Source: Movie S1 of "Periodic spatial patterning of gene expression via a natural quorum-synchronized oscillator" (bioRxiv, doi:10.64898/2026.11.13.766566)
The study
The authors examine the quorum sensing circuit of the bacterium Streptomyces coelicolor, in which cells make diffusible γ-butyrolactone signals. They combine fluorescent reporters, mutants and a mathematical model to ask how the circuit controls cpkO, a regulator of coelimycin antibiotic production, in growing colonies.

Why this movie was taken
It is the basic wild-type recording. One representative colony (strain M145) grows on R2YE agar at 30°C. It carries EGFP driven by the cpkO promoter and mCherry driven by the constitutive promoter ermEp*. The single panel shows the GFP/RFP ratio, i.e. cpkO promoter activity normalized for growth, in false colour with a display range of 0 to 1. No colour bar is visible in the frames supplied; in the paper's related plot red marks high ratio. The authors note relatively high background in ratio images. Frames are 30 min apart for 54 h, starting from a 42-h-old colony; colonies were about 500 µm across at the start. No clock or scale bar is visible in the frames supplied.

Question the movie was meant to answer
As the colony grows, does normalized cpkO promoter activity change over time, and where in the colony?

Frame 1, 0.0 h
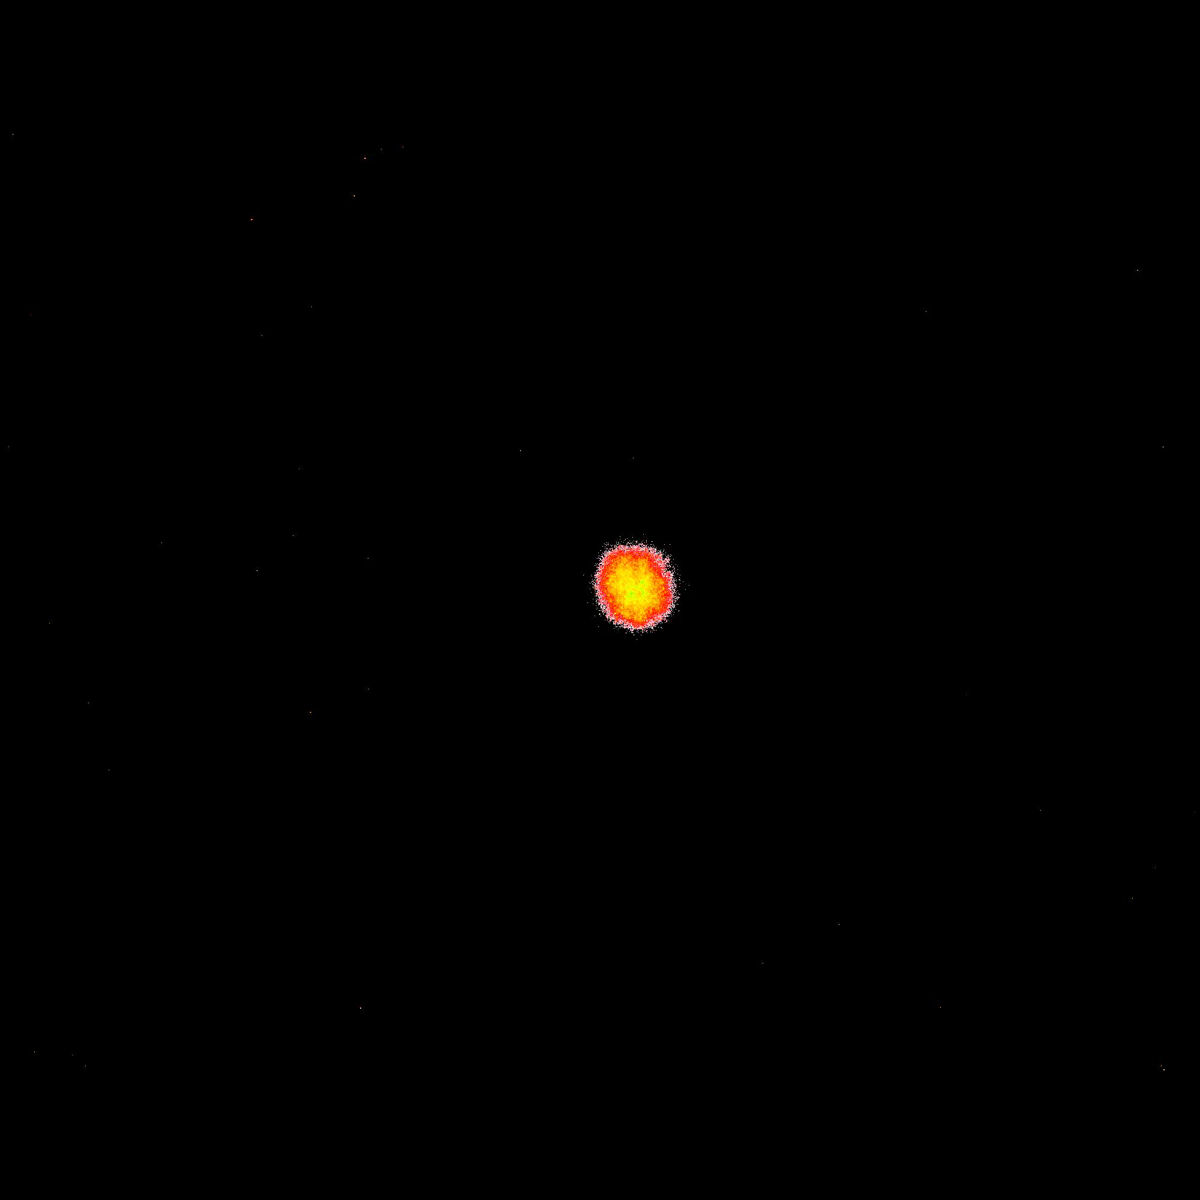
This young Streptomyces coelicolor colony is a mat of branching hyphae that grow at their tips, so its margin holds the newest mycelium and its centre the oldest. From other work, ScbA is needed to make the γ-butyrolactones (SCBs), which diffuse between hyphae. The receptor ScbR represses the cpkO promoter until SCBs bind it and release it from DNA. CpkO then activates the coelimycin biosynthetic genes, and the related repressor ScbR2 is thought to shut the system down later. Here EGFP reports cpkO promoter activity, divided by constitutive mCherry to correct for biomass. The recording asks whether that activity switches with time and whether all regions respond together.

At 42 h the promoter already appears active across the colony, assuming the scale follows the paper's related plot. The ratio is intermediate in the centre and climbs towards the margin. Younger peripheral hyphae may be transcribing cpkO more strongly relative to ermEp*, or the older centre may have accumulated more mCherry. The speckled outermost fringe is weaker evidence, because dividing two faint signals there can inflate the ratio. Since fluorescent proteins can persist, the ratio partly records past expression, and a single frame cannot show whether activity is rising or falling.

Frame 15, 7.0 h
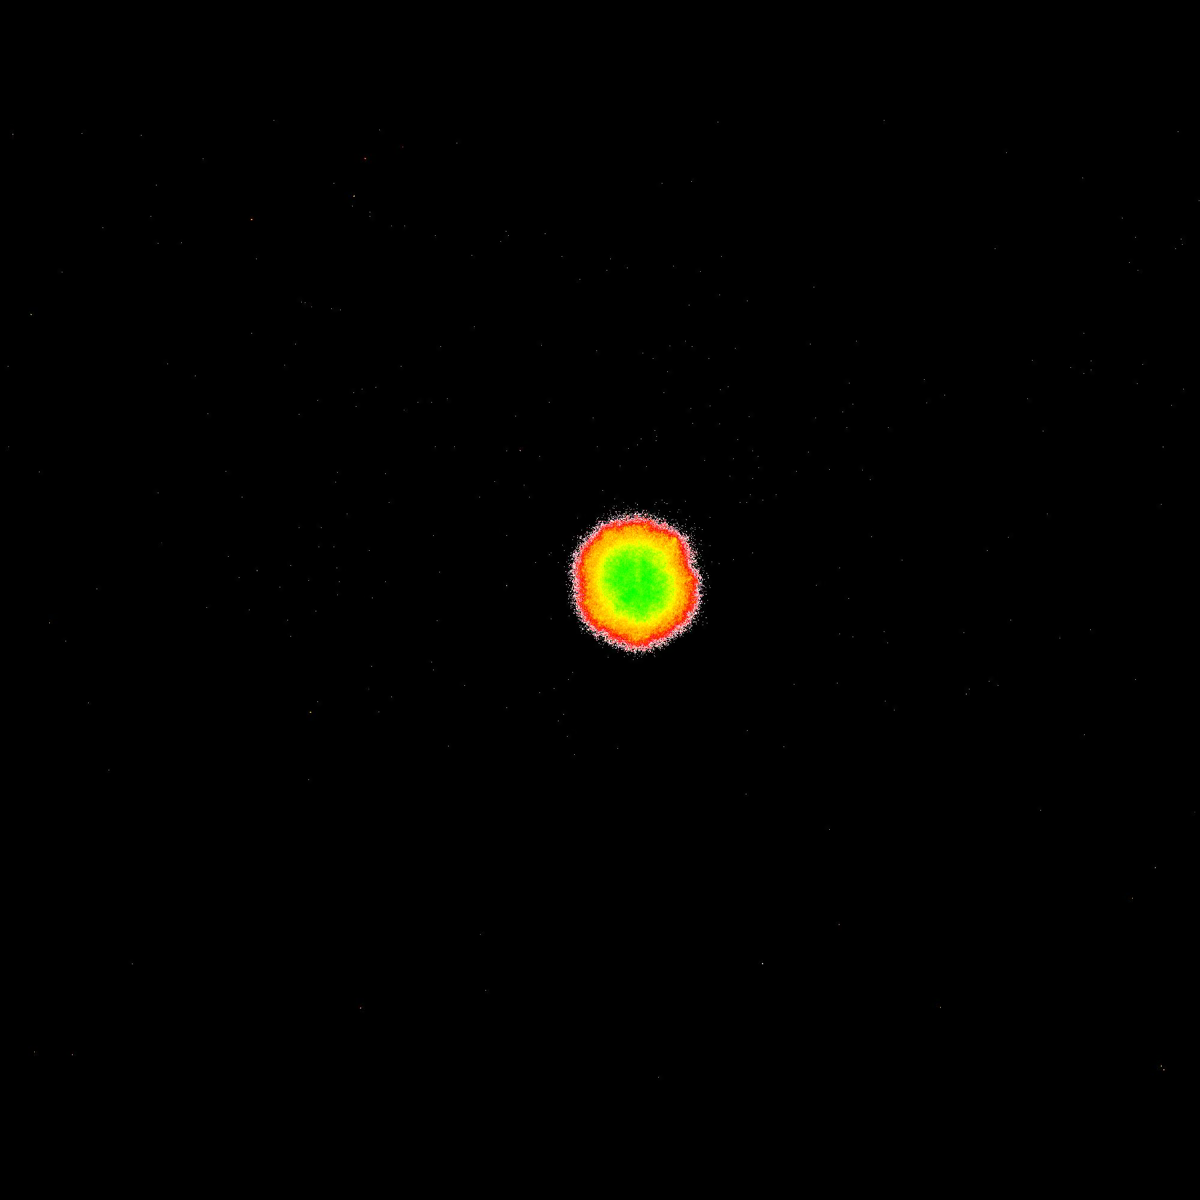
The colony keeps extending at its margin while cpkO reporter output lags behind constitutive expression in the older mycelium. Its diameter grows about 1.6-fold, roughly 20 µm per hour of radial advance if it began near 500 µm. The EGFP/mCherry ratio falls first in the centre, within about an hour, and the low zone then widens steadily. Mycelium where the original margin stood has also dropped to an intermediate ratio, while the high-ratio band has moved out with the new edge. The pattern therefore follows local mycelial age or density, with no colony-wide switch so far.

The central fall need not mean that cpkO has shut off: mCherry only has to accumulate faster than EGFP. ScbR-family repression could contribute, but the frames cannot identify it. Slower mCherry maturation could also raise the ratio in new hyphae, and green-channel background would matter less as biomass thickens. That background makes my earlier reading of an already active promoter at 42 h less secure.

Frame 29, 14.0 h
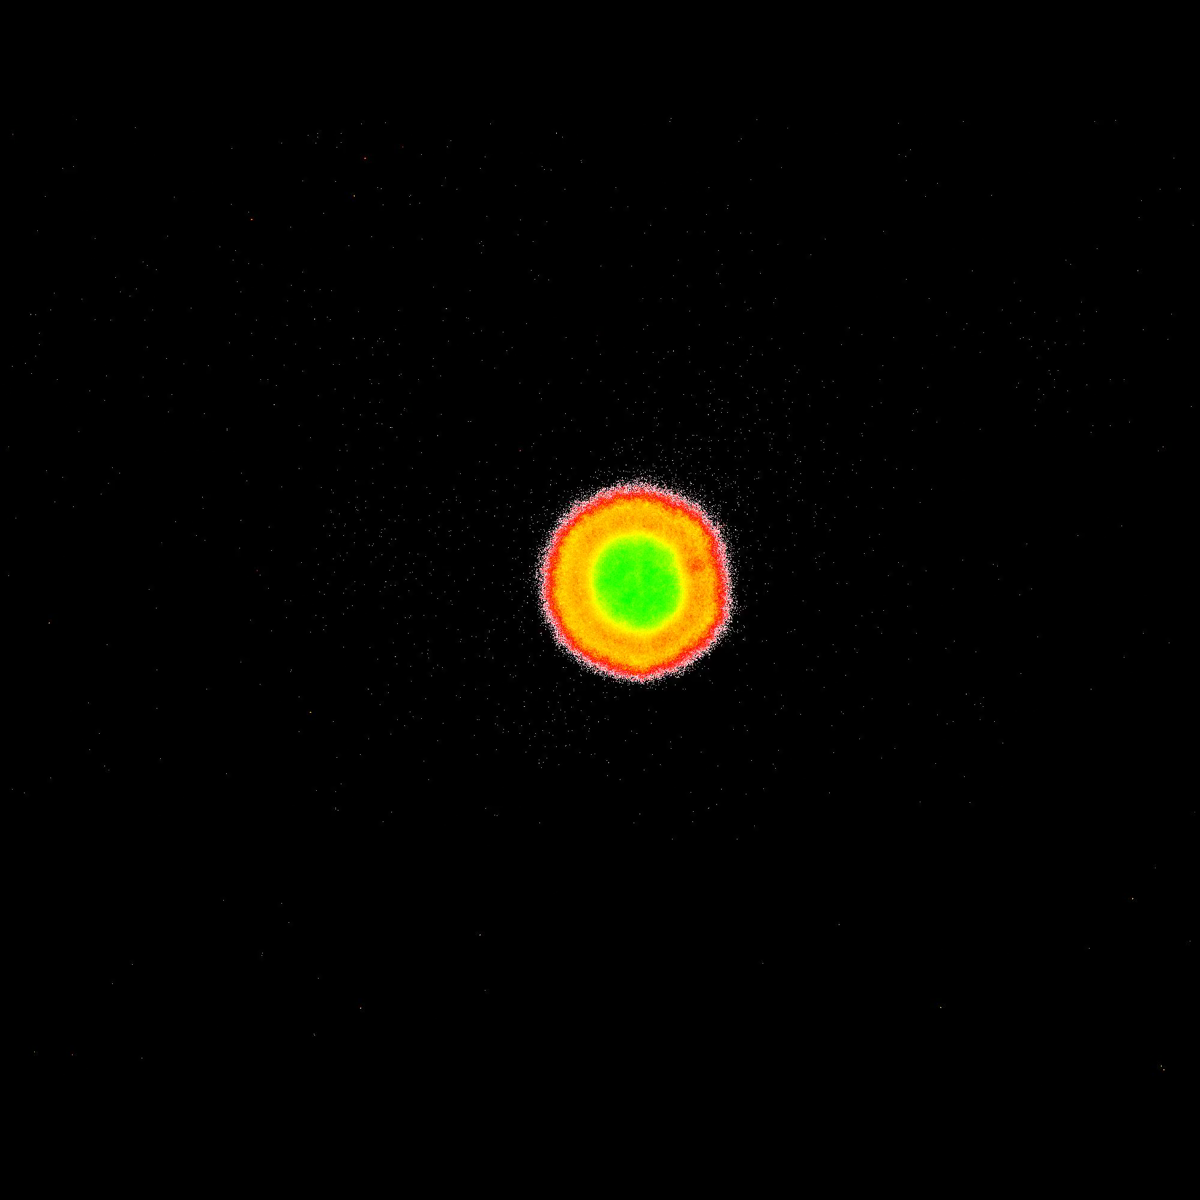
The colony goes through a transient rise and fall in normalized cpkO reporter output, strongest in its younger mycelium. From about 8 to 10.5 h the EGFP/mCherry ratio climbs in the periphery, including hyphae already present at 7 h, and rises slightly in the centre. It then falls in both regions by 13–14 h, leaving a moderate annulus, a low core and a thin high margin.

The rise weakens my earlier reading that the pattern simply follows local age or density, since established mycelium reversed direction. The core also stops widening, so its boundary may preserve a difference in expression history.

An SCB-driven release of ScbR repression, followed by renewed repression, could produce such a pulse, but the ratio cannot show this. Radial advance also speeds up after about 10.5 h, so the fall may partly reflect growth and mCherry catching up. Stable EGFP would be diluted or outpaced even if transcription had only slowed.

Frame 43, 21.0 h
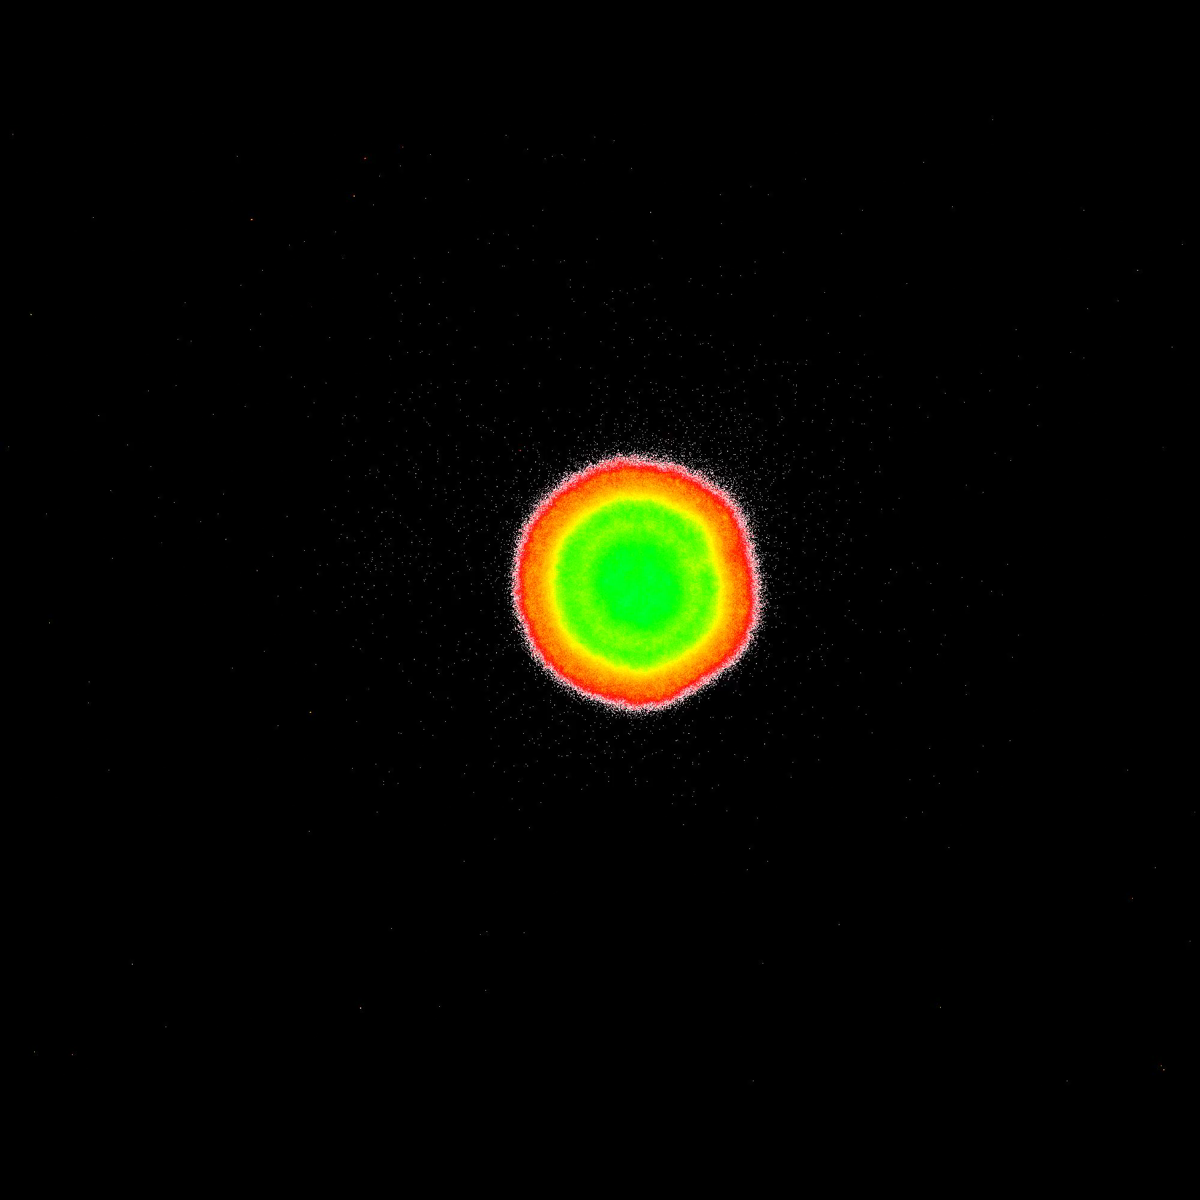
The colony begins a second rise in normalized cpkO reporter output, now confined to its younger mycelium. The earlier fall continues near the margin until about 16.5–17.5 h and farther in until about 20 h. The EGFP/mCherry ratio edges up close to the margin after 18.5 h, and from about 20 h it climbs in a broad outer annulus, including hyphae already in place at 17.5 h, while the interior keeps falling and then levels off. The boundary between them barely moves once it forms, just inside the colony's 14 h margin, and the older core persists within it. These fixed concentric bands strengthen the idea that mycelium retains its expression history.

Two rises about 11 h apart suggest repeated pulses of promoter activity. Fresh hyphae may respond to SCBs while older mycelium is refractory, perhaps because ScbR2 or other repressors have accumulated or metabolism has slowed; this is a guess. Differing trends inside and outside argue against uniform detector drift. However, background speckle beyond the colony also increases, so green-channel background may inflate the ratio in thin outer mycelium.

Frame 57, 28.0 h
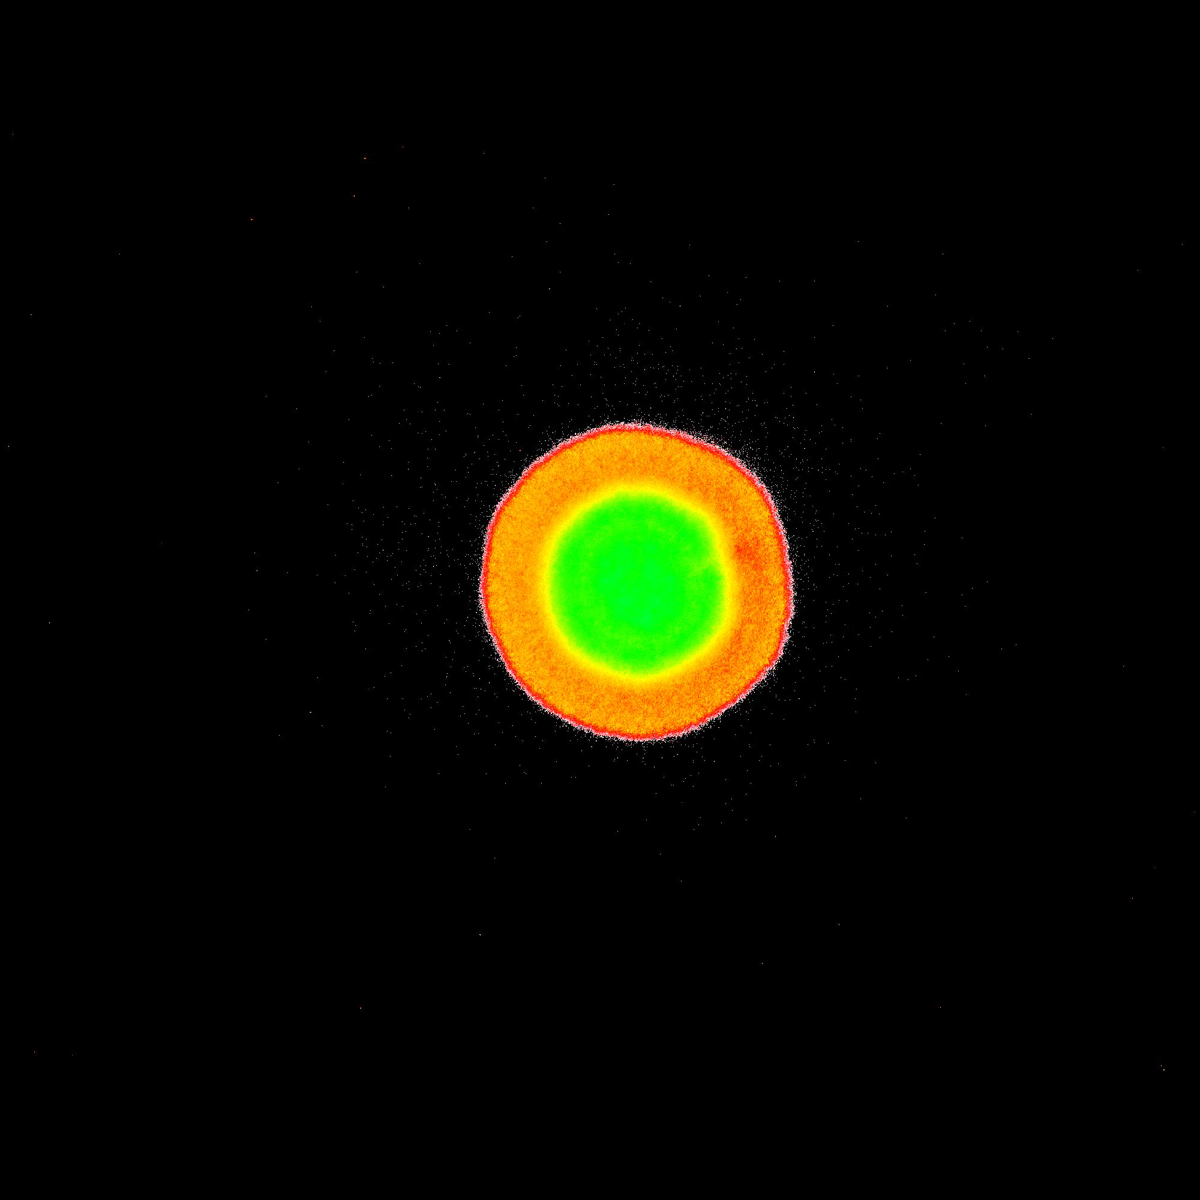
The colony passes through its second pulse of normalized cpkO reporter output. In the outer annulus, the EGFP/mCherry ratio climbs to a peak near 23.5 h, at about nine-tenths of the apparent display range, eases by 25.5 h, then drops faster by 27–28 h. This peak comes about 13 h after the first. Annulus hyphae of different ages, including newly grown ones, rise and fall nearly together, which favours a shared timed cue over local age. SCB-driven derepression followed by ScbR-family repression remains plausible but unseen.

The inner mycelium stays low, with only a slight, roughly synchronous rise before its older bands fade, so "refractory" was probably too absolute and "damped" fits better. One patch of annulus stays above its neighbours through the rise and the fall, on a flank whose margin trails slightly, perhaps reflecting slower local growth.

Growth continues as output falls, so mCherry accumulation and EGFP dilution may contribute. Background speckle builds to 24.5 h but collapses in a single frame at 25 h, when the annulus is still near its peak, and builds again as the annulus falls. It therefore does not explain the pulse.

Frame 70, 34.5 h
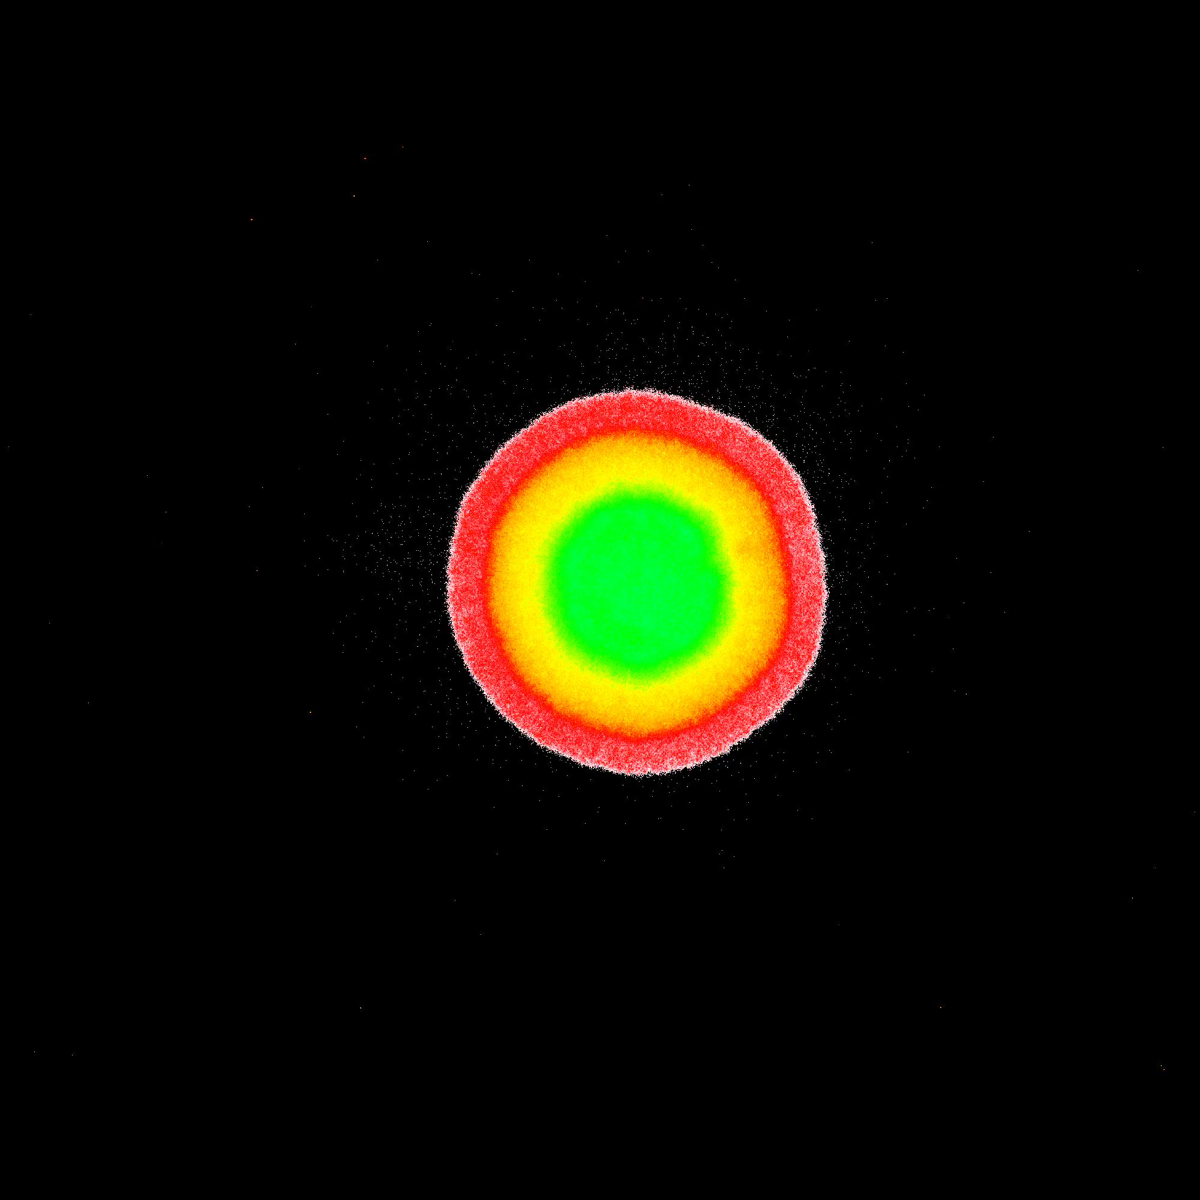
The colony enters a third pulse of normalized cpkO reporter output, strongest in its newest mycelium. The second pulse keeps decaying across the annulus until about 30 h. From 31 h the EGFP/mCherry ratio rises in an outer ring and by 34.5 h levels off at roughly nine-tenths of the apparent display range, so its height is probably not clipped. This rise begins about 12 h after the second.

The ring's inner boundary stays put just inside the 28 h margin while hyphae advance beyond it. Mycelium that responded strongly last time keeps falling until about 32.5–33 h and then barely recovers, apart from its outermost part. My earlier contrast between timed cue and local age was too sharp: a shared cue, possibly SCBs, may set timing while age or a previous response limits response size. Older hyphae may be more repressed, or stored reporter may buffer their ratio.

At 34 h background speckle collapses and the ratio steps up in every zone within one frame. The core's slight rise is therefore probably an imaging shift, which also sharpens the ring's last step. It cannot explain the ring's steady climb from 31 to 33.5 h, when the core stays flat or falls, although low mCherry may exaggerate the youngest hyphae's ratio.

